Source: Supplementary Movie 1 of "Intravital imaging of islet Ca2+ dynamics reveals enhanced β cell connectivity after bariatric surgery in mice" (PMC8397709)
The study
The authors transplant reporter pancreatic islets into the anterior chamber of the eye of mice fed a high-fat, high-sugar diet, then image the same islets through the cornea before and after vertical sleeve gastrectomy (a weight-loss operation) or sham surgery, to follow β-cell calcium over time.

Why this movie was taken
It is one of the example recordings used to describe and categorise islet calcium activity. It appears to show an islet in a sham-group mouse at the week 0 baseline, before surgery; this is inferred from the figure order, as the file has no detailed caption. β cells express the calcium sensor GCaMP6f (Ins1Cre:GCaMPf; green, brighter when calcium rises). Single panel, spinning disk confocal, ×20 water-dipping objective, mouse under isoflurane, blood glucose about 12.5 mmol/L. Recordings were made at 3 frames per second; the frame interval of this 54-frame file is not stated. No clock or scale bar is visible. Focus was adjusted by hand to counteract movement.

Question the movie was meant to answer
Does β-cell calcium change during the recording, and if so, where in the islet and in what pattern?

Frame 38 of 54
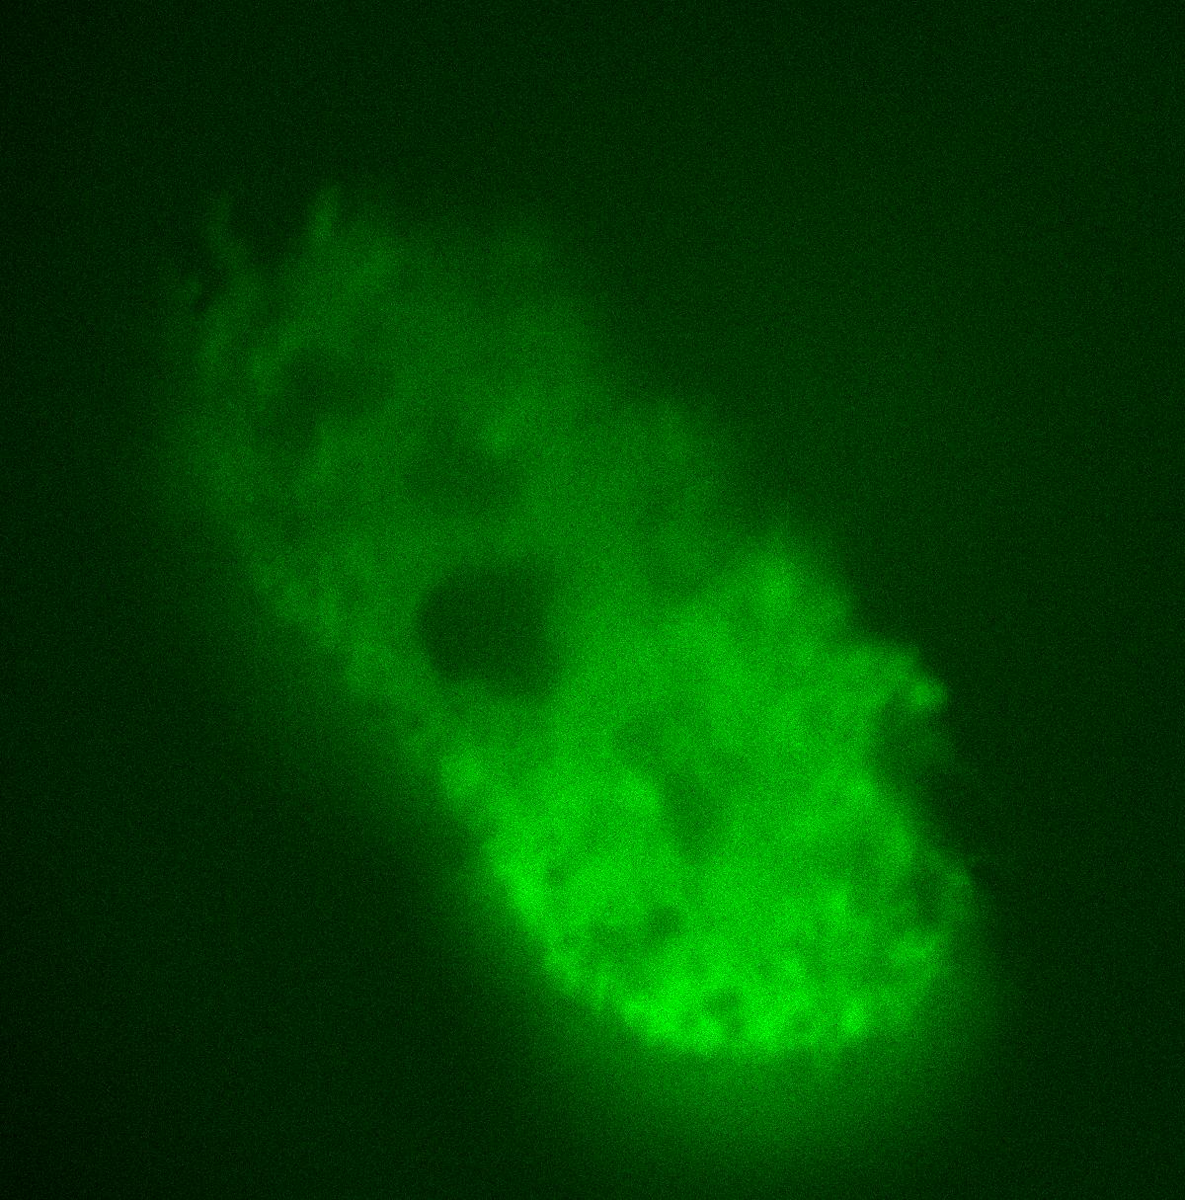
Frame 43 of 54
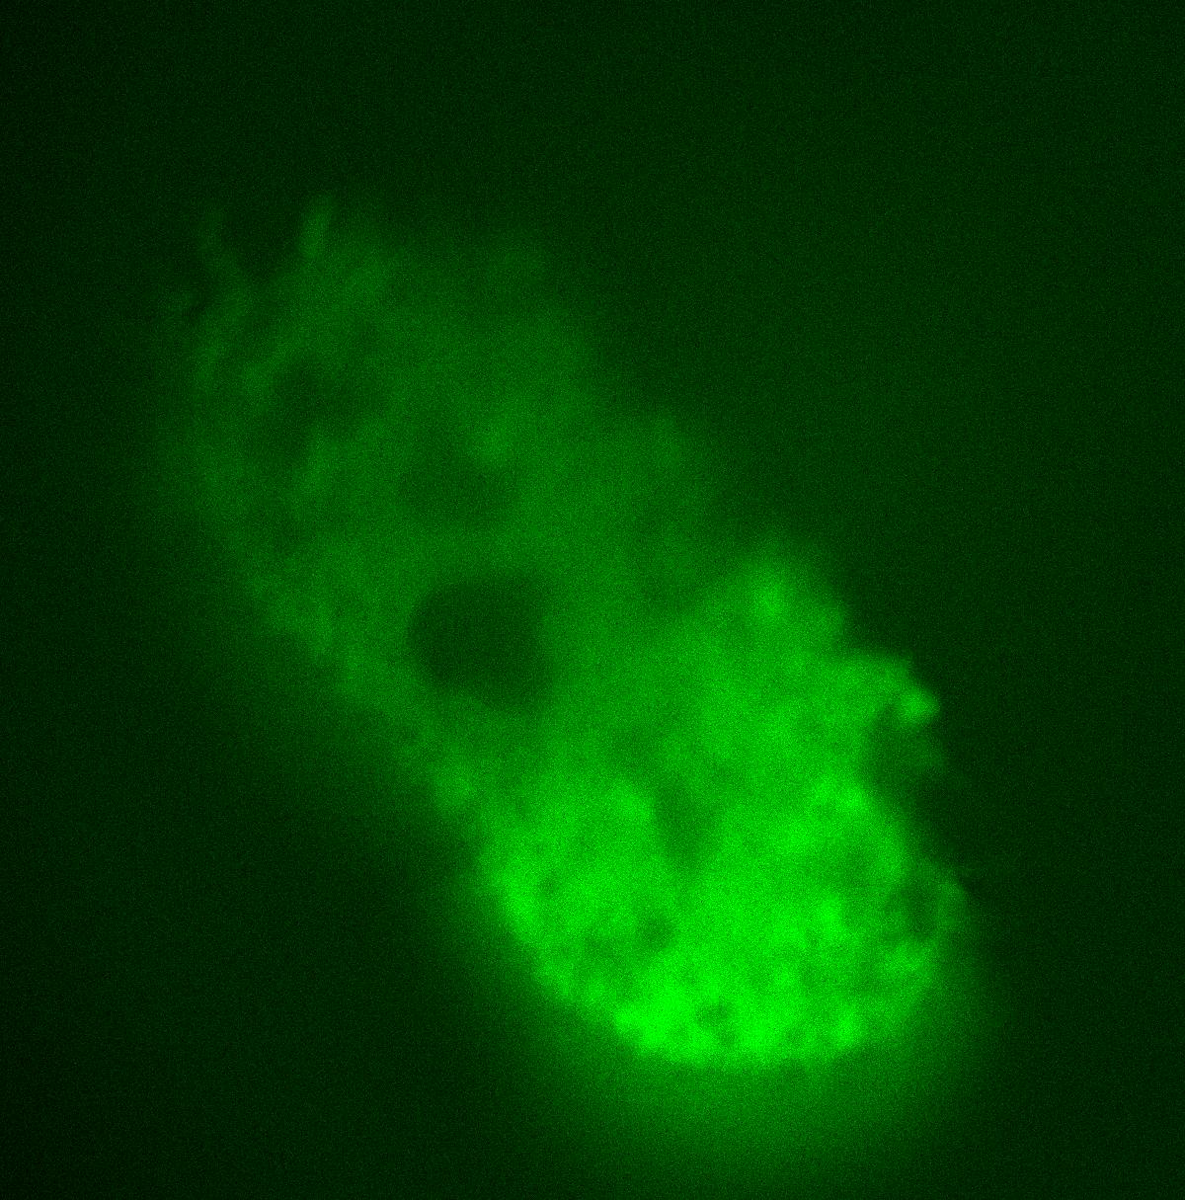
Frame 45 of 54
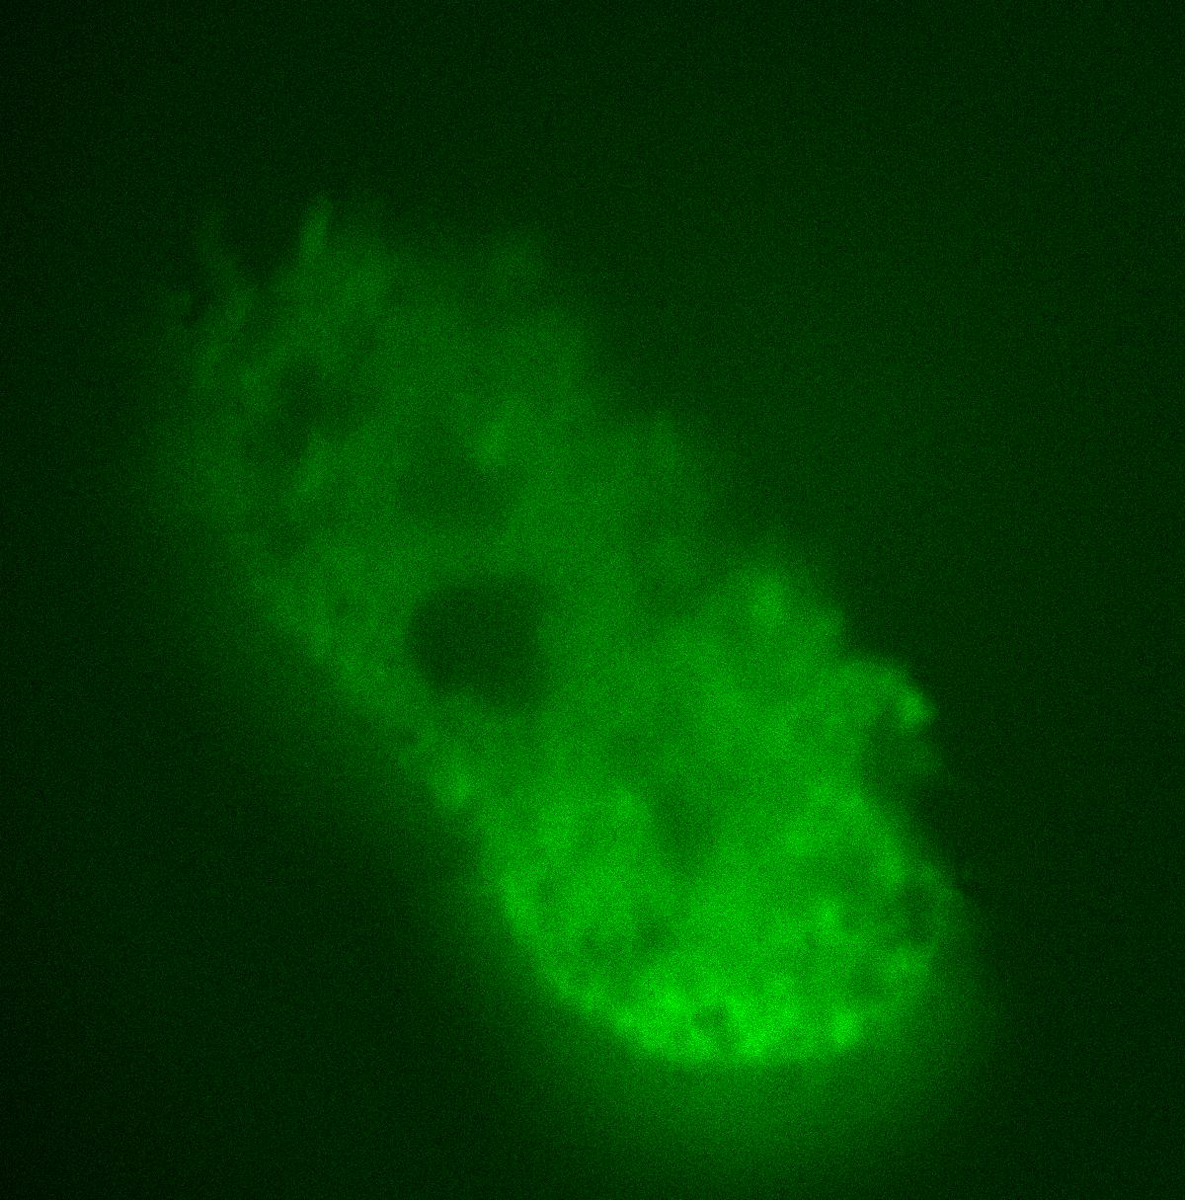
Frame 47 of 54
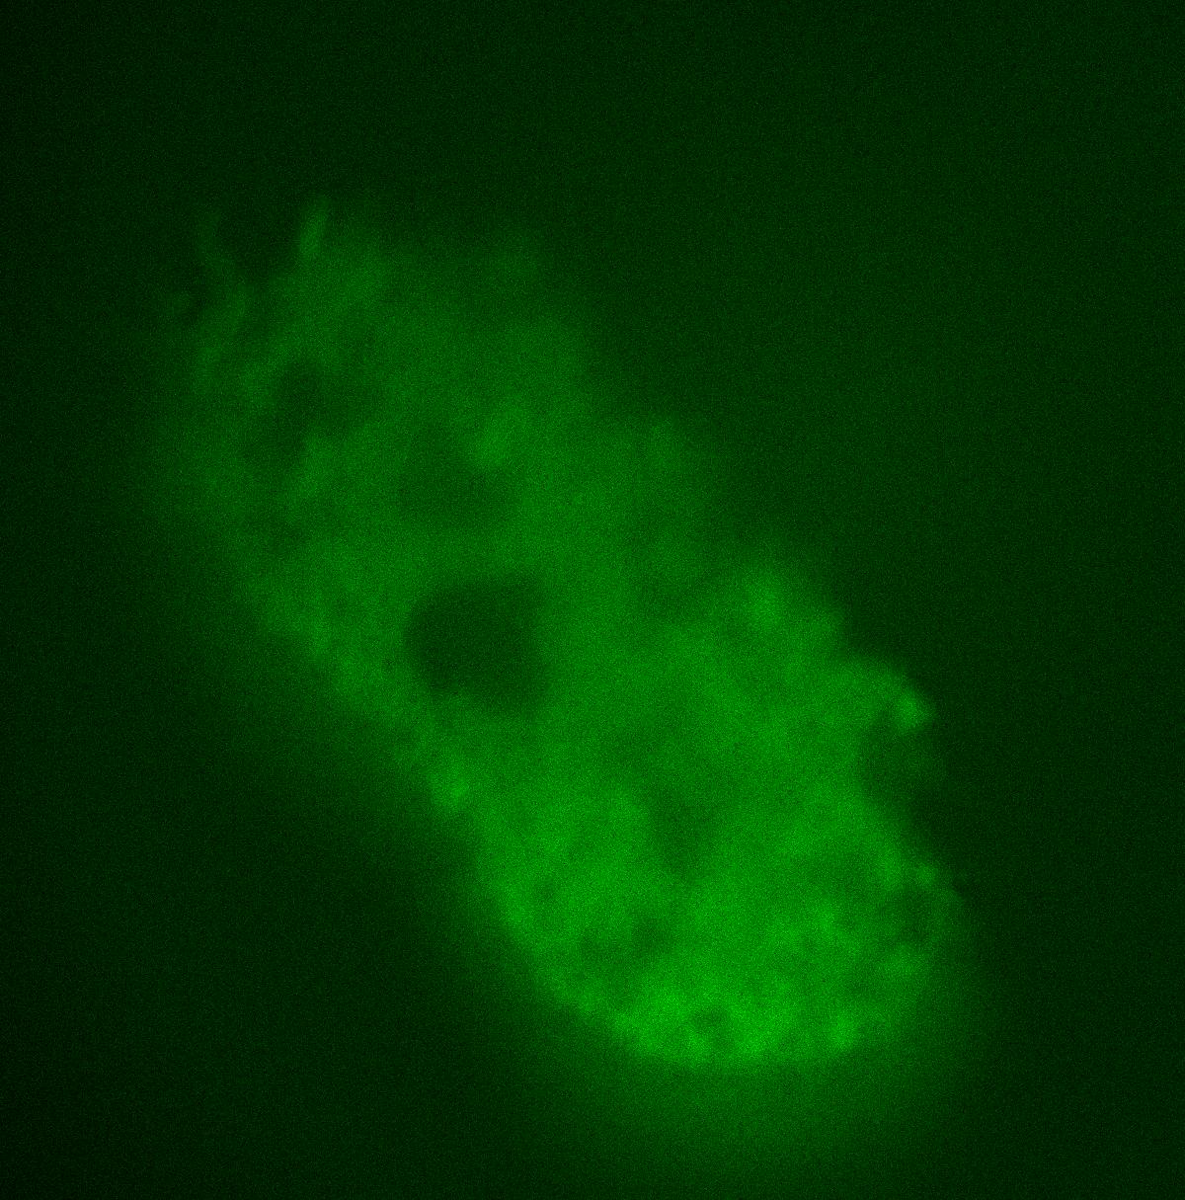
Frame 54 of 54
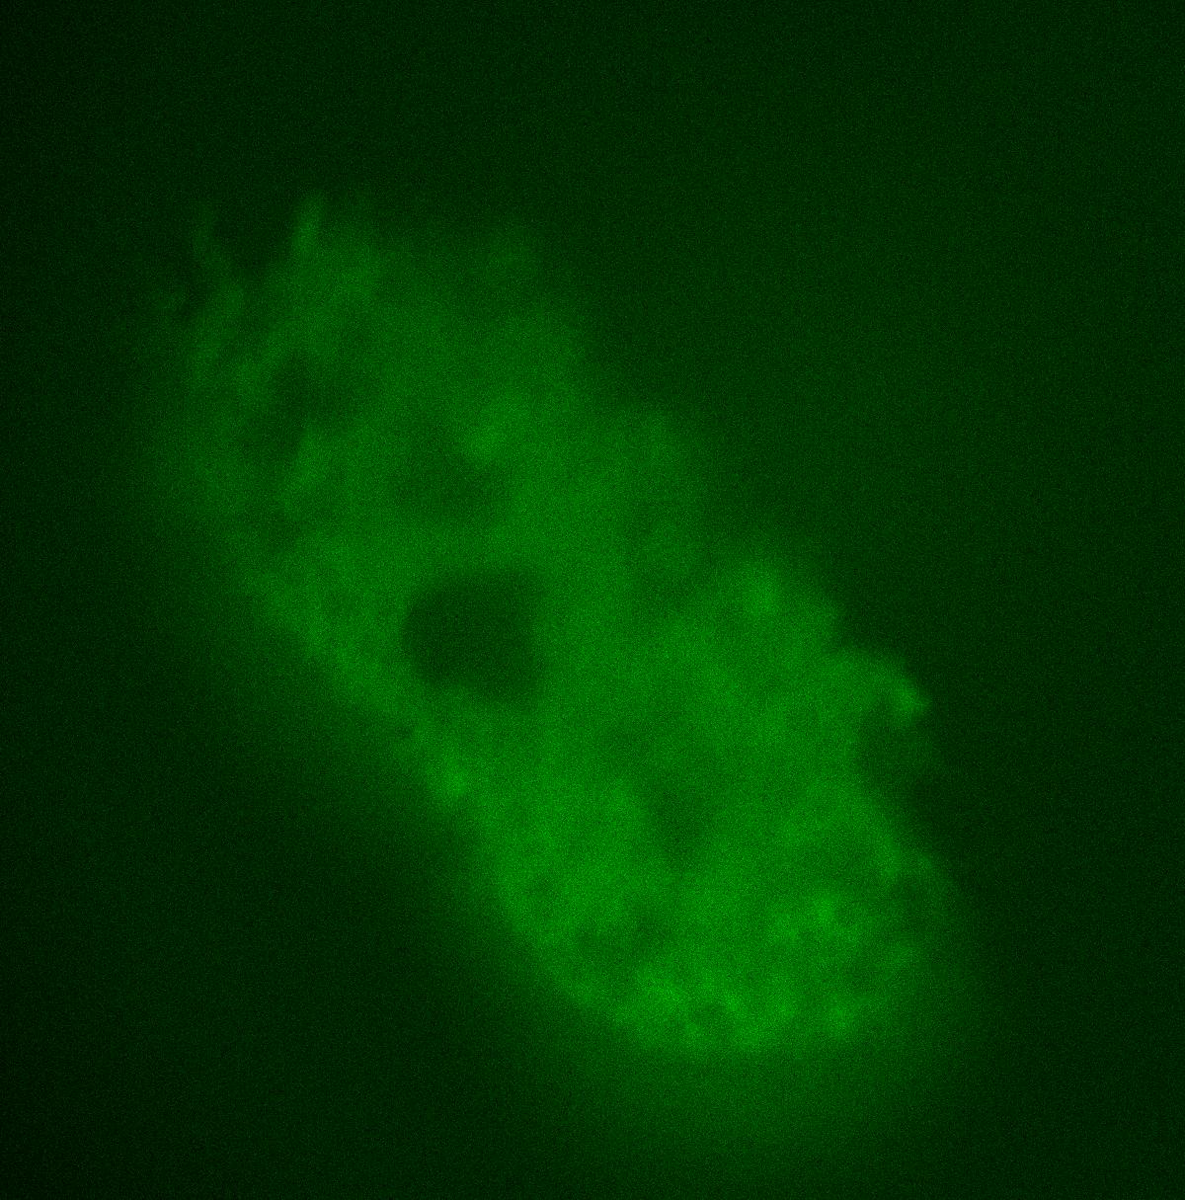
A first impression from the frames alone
Calcium surges to its highest level just before the active phase collapses. After a long, slowly creeping plateau, the rounded half climbs to about twice its opening level at frames 41–43 and then falls at frames 44–45. A simple plateau would end by fading or dropping from its existing level, not by first overshooting. Inference: candidates are a final intense burst of firing, endoplasmic reticulum calcium release, or a new pulse arriving on an unfinished one. High calcium could then end the phase by activating potassium currents and by consuming ATP in pumping, which favours KATP opening. One event cannot show that surge and collapse are causally linked.

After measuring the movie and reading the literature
Islet calcium peaks just before one phase ends
In one mouse islet imaged in the eye, the last active end brightened for about a second to its highest level and then fell; one other movie and some published traces look similar, but two long phases in the paper's other movies ended without it.

β cells in an islet switch on and off in slow phases, with faster calcium oscillations on top. Here activity starts at the lower right, crosses the islet within a few frames, withdraws slowly towards the rounded lower end, and finally stops there. Does that end surge before it stops?

First, what cannot be settled. The claim of a causal link needs many consecutive phases compared with shuffled times, plus store imaging or channel block. One event with one cytosolic sensor offers neither. The sister-movie test came out mixed: Movie 2 shows a terminal peak (224 of 264 tiles), while Movie 5 (66 of 386) and Movie 6 (1 of 327) mostly do not.

What is seen: the end bins rise from about 1.65 to 1.9-2.0 times baseline between frames 39 and 43 and drop at frames 44-45. In the outer two thirds of the late-falling area, 118 of 128 tiles exceed all earlier frames; in the third near the quiet half only 4 of 64 do. The claim therefore narrows to the end, not the whole rounded half, whose average at frame 43 only equals frame 31. The end margin brightens first, the upper right a frame later.

The rise is unlikely to be ordinary plateau wiggling (0.8% of simulated runs), though that model rests on 15 frames and an event chosen by eye. Part of it is rebound from a dip at frame 39; against frames 34-38 it is 17%. Background and quiet half hold steady at frames 41-43, and texture and contrast persist, but drift coincides and some movement contribution remains possible.

The best reading is a tall last wavelet on a slow phase. A strict rhythm is not established, as the wiggles correlate at six frames, near a probable breathing rhythm. Tissue in this islet that switched off at frames 28-41 faded without overshoot; the earliest region showed a small one. Firing, store release and potassium-channel feedback are all untested.

The source paper calls this a wave. Opening its Figure 4 changed my view: one unremarked trace has its tallest peak last, and two of three short events in another lean that way, by eye. Figure 2ai shows area 1 declining without overshoot. Slice work describes fast oscillations on slow ones and a calcium tail attributed to ER leak; light-sheet work places wave initiation and termination at the islet edge.

Conclusion: a real, modest, regional last peak in one event, with similar shapes already plotted in the source. It is not general, and cause is unproven.

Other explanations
1. Specific terminal surge tied to how a phase ends (final burst, ER release, then K-channel opening), about 17%. For: 118 of 128 tiles in the outer two thirds exceed all earlier frames; Movie 2; trace 4a-iii. Against: Movies 5 and 6; tissue of this islet that switched off earlier has median end/previous ratios 1.12 (frames 20-27), 0.96 (28-34) and 0.77 (35-41), against 1.10 for the last group. Needed tests that cannot be run here: many consecutive phases against shuffled times, ER imaging, channel block.

2. Movement or focus as main cause, about 15%. For: drift at frames 40-43; quiet-half wiggles correlate weakly (r 0.31). Against: background, quiet half, contrast and texture hold, halo brightens.

3. New pulse on an unfinished one, about 5%. For: travelling rise. Against: it stays inside the active end and does not re-enter the quiet half.

4. File played backwards, below 5%. For: Figure 2ai correlates better with the reversed movie (0.93, 0.90, 0.84, at 1.5x stretch, hand-read values, many windows searched) than forward (best mean 0.28). Against: flat baseline, abrupt onset, exponential fall; Movie 6 has the same shape; frame differences match neither direction (at most 0.44). The figure window is unmatched.

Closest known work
PMC8397709 (source, opened): nearest. Same preparation, and Figure 4a plots similar last-peak shapes. Differs: not remarked on or quantified.
PMC8021717 (opened, passages): fast oscillations ride on slow ones in mouse slices. Differs: slices; no tallest final oscillation in passages read.
PMC3855743 (opened, passages): oscillations of about 2 s and a slow calcium tail after repolarisation attributed to ER leak. Differs: no pre-termination surge in passages read.
PMC3554663 (opened, passages): fast oscillations on a plateau; deactivation after glucose lowering.
PMC11820133 (opened, passages): peripheral cells control start and end of waves. Differs: no surge in passages read.
PMC13456486 (opened, one passage): ER stores and calcium waves; not this event.
Left as new: only the measured regional confinement and travelling order of one last peak.

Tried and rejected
Illumination jump: rejected for frames 41-43, present at 44. Multiplicative flash correction distorted frames 11, 24 and 44; additive used instead. Saturation as cause: rejected. Focus alone: not supported. Regular 3-frame rhythm: not established. Surge before every region's switch-off: not general. Figure 2ai matched forward or reversed: no frame-level match. Registering the sister movies left the outcome unchanged: Movie 2 positive, 5 and 6 negative. My first wording, that the rise was barely bigger than earlier wiggles, was too strong against the claim and is withdrawn for the outer two thirds. Searches returned no direct report by title or opening.

